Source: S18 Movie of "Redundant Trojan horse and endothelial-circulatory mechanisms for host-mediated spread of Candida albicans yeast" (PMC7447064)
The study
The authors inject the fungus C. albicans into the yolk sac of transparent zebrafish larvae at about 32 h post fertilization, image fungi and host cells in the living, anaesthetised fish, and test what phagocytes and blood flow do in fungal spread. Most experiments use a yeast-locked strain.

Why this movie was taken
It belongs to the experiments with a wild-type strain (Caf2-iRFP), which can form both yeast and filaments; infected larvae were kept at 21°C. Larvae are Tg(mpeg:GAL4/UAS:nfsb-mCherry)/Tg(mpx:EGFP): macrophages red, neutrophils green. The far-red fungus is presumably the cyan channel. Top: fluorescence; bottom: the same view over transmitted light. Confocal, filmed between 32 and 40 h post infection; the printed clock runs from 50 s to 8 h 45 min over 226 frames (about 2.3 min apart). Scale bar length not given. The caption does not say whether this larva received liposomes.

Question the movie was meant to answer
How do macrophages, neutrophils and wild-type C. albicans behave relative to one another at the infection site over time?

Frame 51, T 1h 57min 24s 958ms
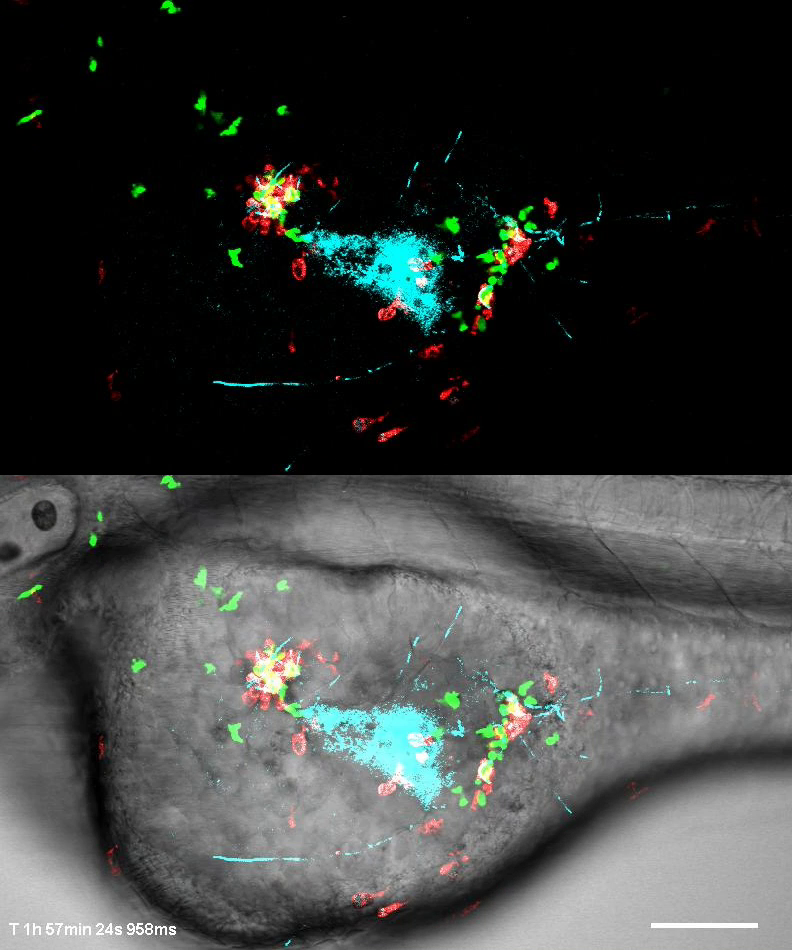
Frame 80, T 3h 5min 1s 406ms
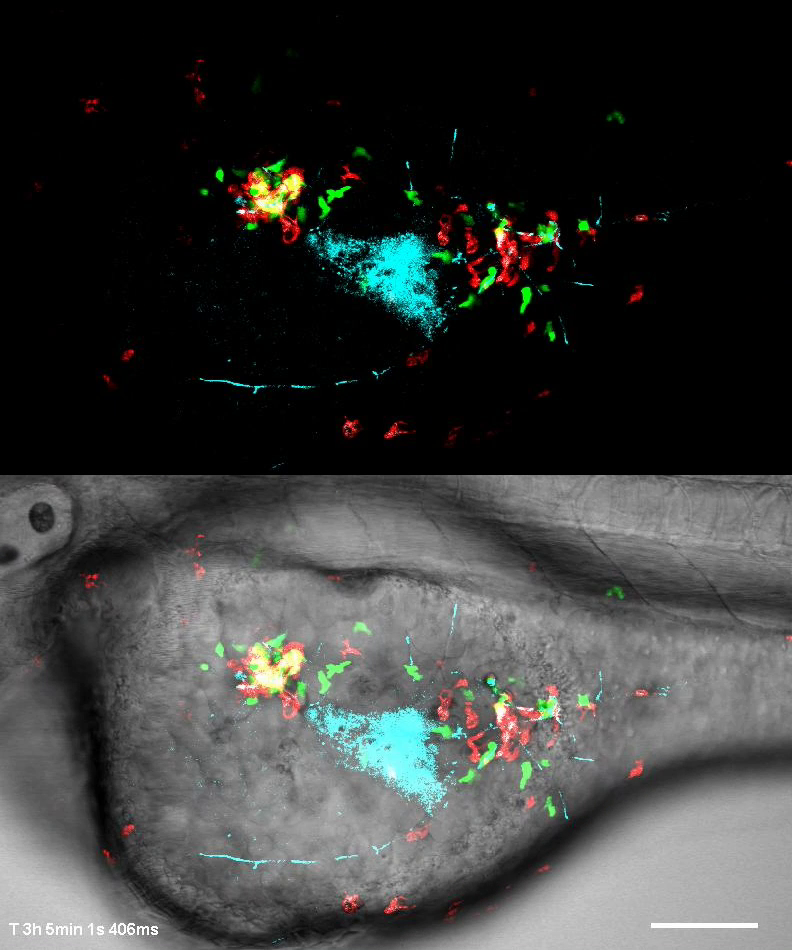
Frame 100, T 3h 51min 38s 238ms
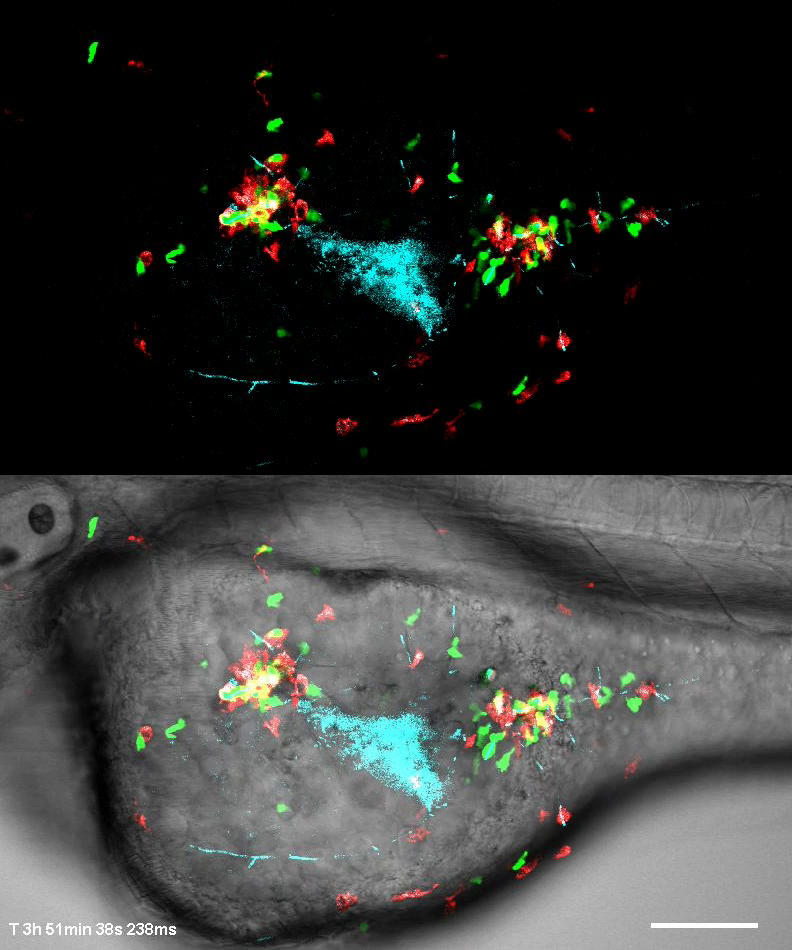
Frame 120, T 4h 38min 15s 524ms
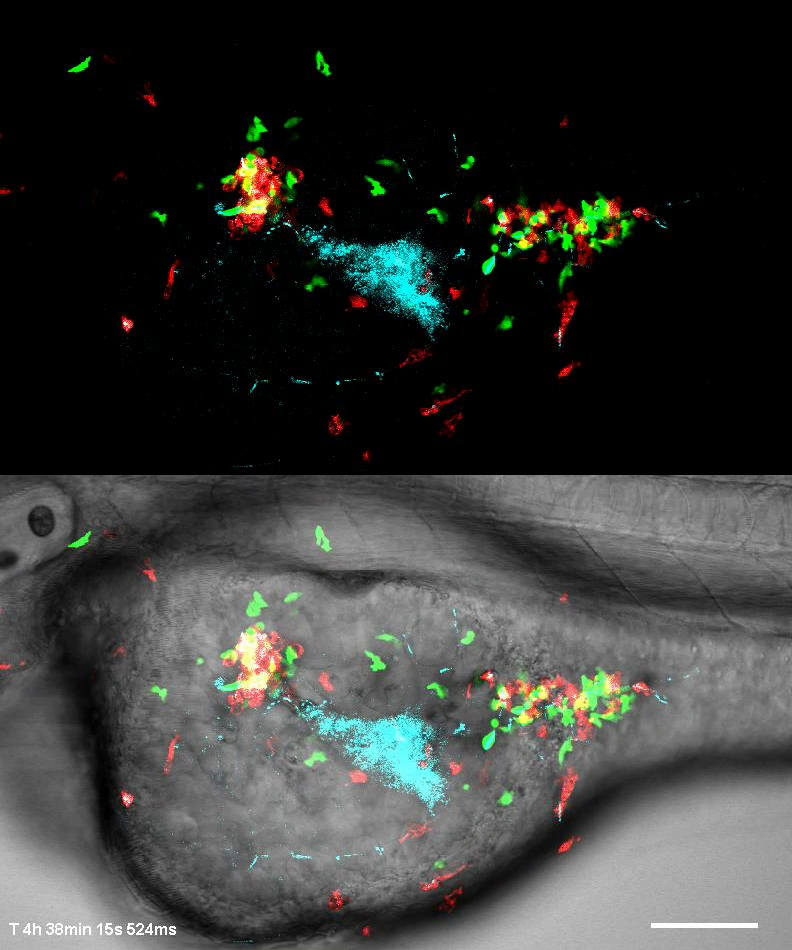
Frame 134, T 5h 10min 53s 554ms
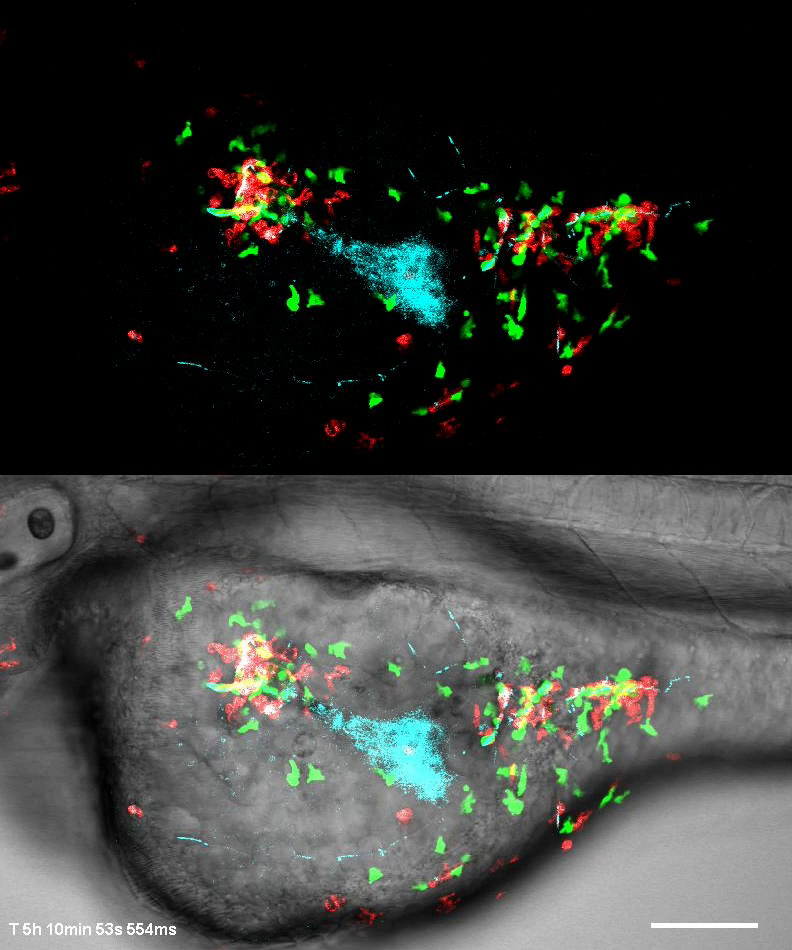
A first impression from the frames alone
Neutrophils swarm, release and swarm again at the same hyphae for about seven hours. Frames: packing near 1 h 57, 3 h 30-3 h 50, 4 h 21, 5 h 43-6 h 00, 6 h 30 and 7 h 28, separated by fan-outs near 2 h 30-3 h 05, 4 h 07, 5 h 10, 6 h 13 and 7 h 00. The fungus stays in place throughout, so clearing the target does not explain each release. Established: swarm amplification by lipid mediators and chemokines, and its limitation by receptor desensitization, are known elsewhere. Inference: a renewable attractant with a refractory period would give such relaxation-like cycles. Random redistribution of a growing cell population is the main alternative.

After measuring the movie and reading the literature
Neutrophils gather and scatter, but without a rhythm
In one infected zebrafish larva, neutrophils on fungal filaments clearly scattered in two of the five break-ups claimed, but no rhythm was found, the swings were no larger than independently moving cells would give, and repeated forming and scattering of neutrophil swarms in zebrafish has already been published.

The claim was that neutrophils swarm onto the same hyphae, let go and swarm again for seven hours, perhaps driven by attractant pulses. What cannot be tested comes first: there is one larva, no reporter and no blocker, so no cause is shown.

Of five fan-outs claimed, two are clear. Between 1.8 and 2.15 h neutrophils pack onto the posterior hyphae; by 2.95 h the core has lost about half or more under all four thresholds tried, and it refills by 3.7 h. Where those cells went is not shown, because the surroundings barely gain. At 5.6-6.0 h the surroundings empty as the core fills; cells then stream out within about 16 minutes. Core area falls only 10%, less than half of what the surroundings gain, but optical flow at the core side gives 1220 px outward against 76 inward. Steady focus and smooth drift argue against an artefact.

The other three are weaker. Near 5.2 h the local total rises 40% and the core does not shrink, although some outward flow is measured. The 4.1 and 7 h fan-outs change the core by 4% or less. An unlisted scatter at 7.6 h loses 10%.

No rhythm exceeds red noise, but that test would catch only strong cycles. Off-axis swings match independently arriving and leaving cells (Fano 1.02, p = 0.28), and so does the first core dip (p = 0.15-0.39). The 6 h dip is borderline (p = 0.10). Tracks show no shared phases but miss fast streams. Against my reading, outward flow rises about fivefold at 6 h; part of the one-sidedness is expected, since few cells were left outside to return. Macrophages and the anterior cluster do not follow. The fungus is not constant: hyphae break, shift and become covered.

S2, the only other movie measured, shows no waves, but on yeast-locked fungus. Fig 7, S3 Fig, S5 Fig and the text passages read do not report this behaviour. Zebrafish wound swarms that form, dissipate and re-form are published, and human neutrophils swarm on C. albicans hyphae in vitro. What is left is two such episodes at hyphae in one living larva.

My inference, at 0.6: ordinary exchange in a growing population with irregular transient swarms. Isolated collective bursts remain possible (0.28); a refractory clock is unlikely (0.07). Faster imaging of several larvae with an LTB4 or calcium reporter would decide.

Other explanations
1. Isolated, irregular collective bursts set off by local events (a dying neutrophil, a broken or newly exposed hypha). For: release 4 outflow; sudden first packing at frames 46-51; hyphae do change. Against: size within the independent-cell null; no trigger timed. Probability 0.28.
2. Renewable attractant with a refractory period (the reader's reading). For: refilling after frame 77; release 4. Against: no period found (weak test), 2 clear cycles about 3.5 h apart, anterior cluster uncorrelated (0.06), macrophage packing uncorrelated (-0.06). Desensitization as described in PMC8648768 gives arrest of clustered cells, not release. Probability 0.07.
3. Target clearing. For: visible fungus falls. Against: gradual, and confounded by covering and bleaching. Not excluded as a contributor.
4. Focus, drift or display artefact. Against: steady sharpness, smooth drift, threshold-robust episodes. Probability 0.02.

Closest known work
PMC8298094 (opened): nearest. Zebrafish mpx:GFP larvae; in 14% of larvae clusters 'formed and dissipated (stable for <1 hour) multiple times', with re-formation shown. Same: animal, reporter, repeated gather and scatter. Differs: tailfin wound, not hyphae in the yolk. What is left as new: two such episodes on wild-type C. albicans hyphae in one larva.
PMC12256248 (opened): human neutrophils swarm on live C. albicans hyphae in vitro with calcium waves; repeated release not found in the passages read.
PMC10602121 (opened): swarms on C. albicans in mouse tongue sections; cites repetitive calcium waves during initiation, ended by NADPH oxidase.
PMC8648768 (opened): commentary; GRK2 desensitization arrests clustered cells while peripheral cells explore.
PMC7372224 (not opened; abstract opening only): zebrafish wound swarms, connexins and calcium.

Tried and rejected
Rejected: a regular cycle; the fungus staying unchanged; my own first statements that the 5.2 h fan-out is only arrivals (flow shows some outflow), that core loss balances off-axis gain in release 4 (it covers under half; flow, not area, supports release) and that all late releases are a few per cent (frames 194-200 lose 10%). Weak tests: nearest-neighbour tracks (median 9 frames, link cap), periodicity (low power), optical flow (breaks continuity in packing 6; run did not reach frames 194-200). Not run: single-cell tracking through the core, an all-frame flow null, a reporter or blocker.

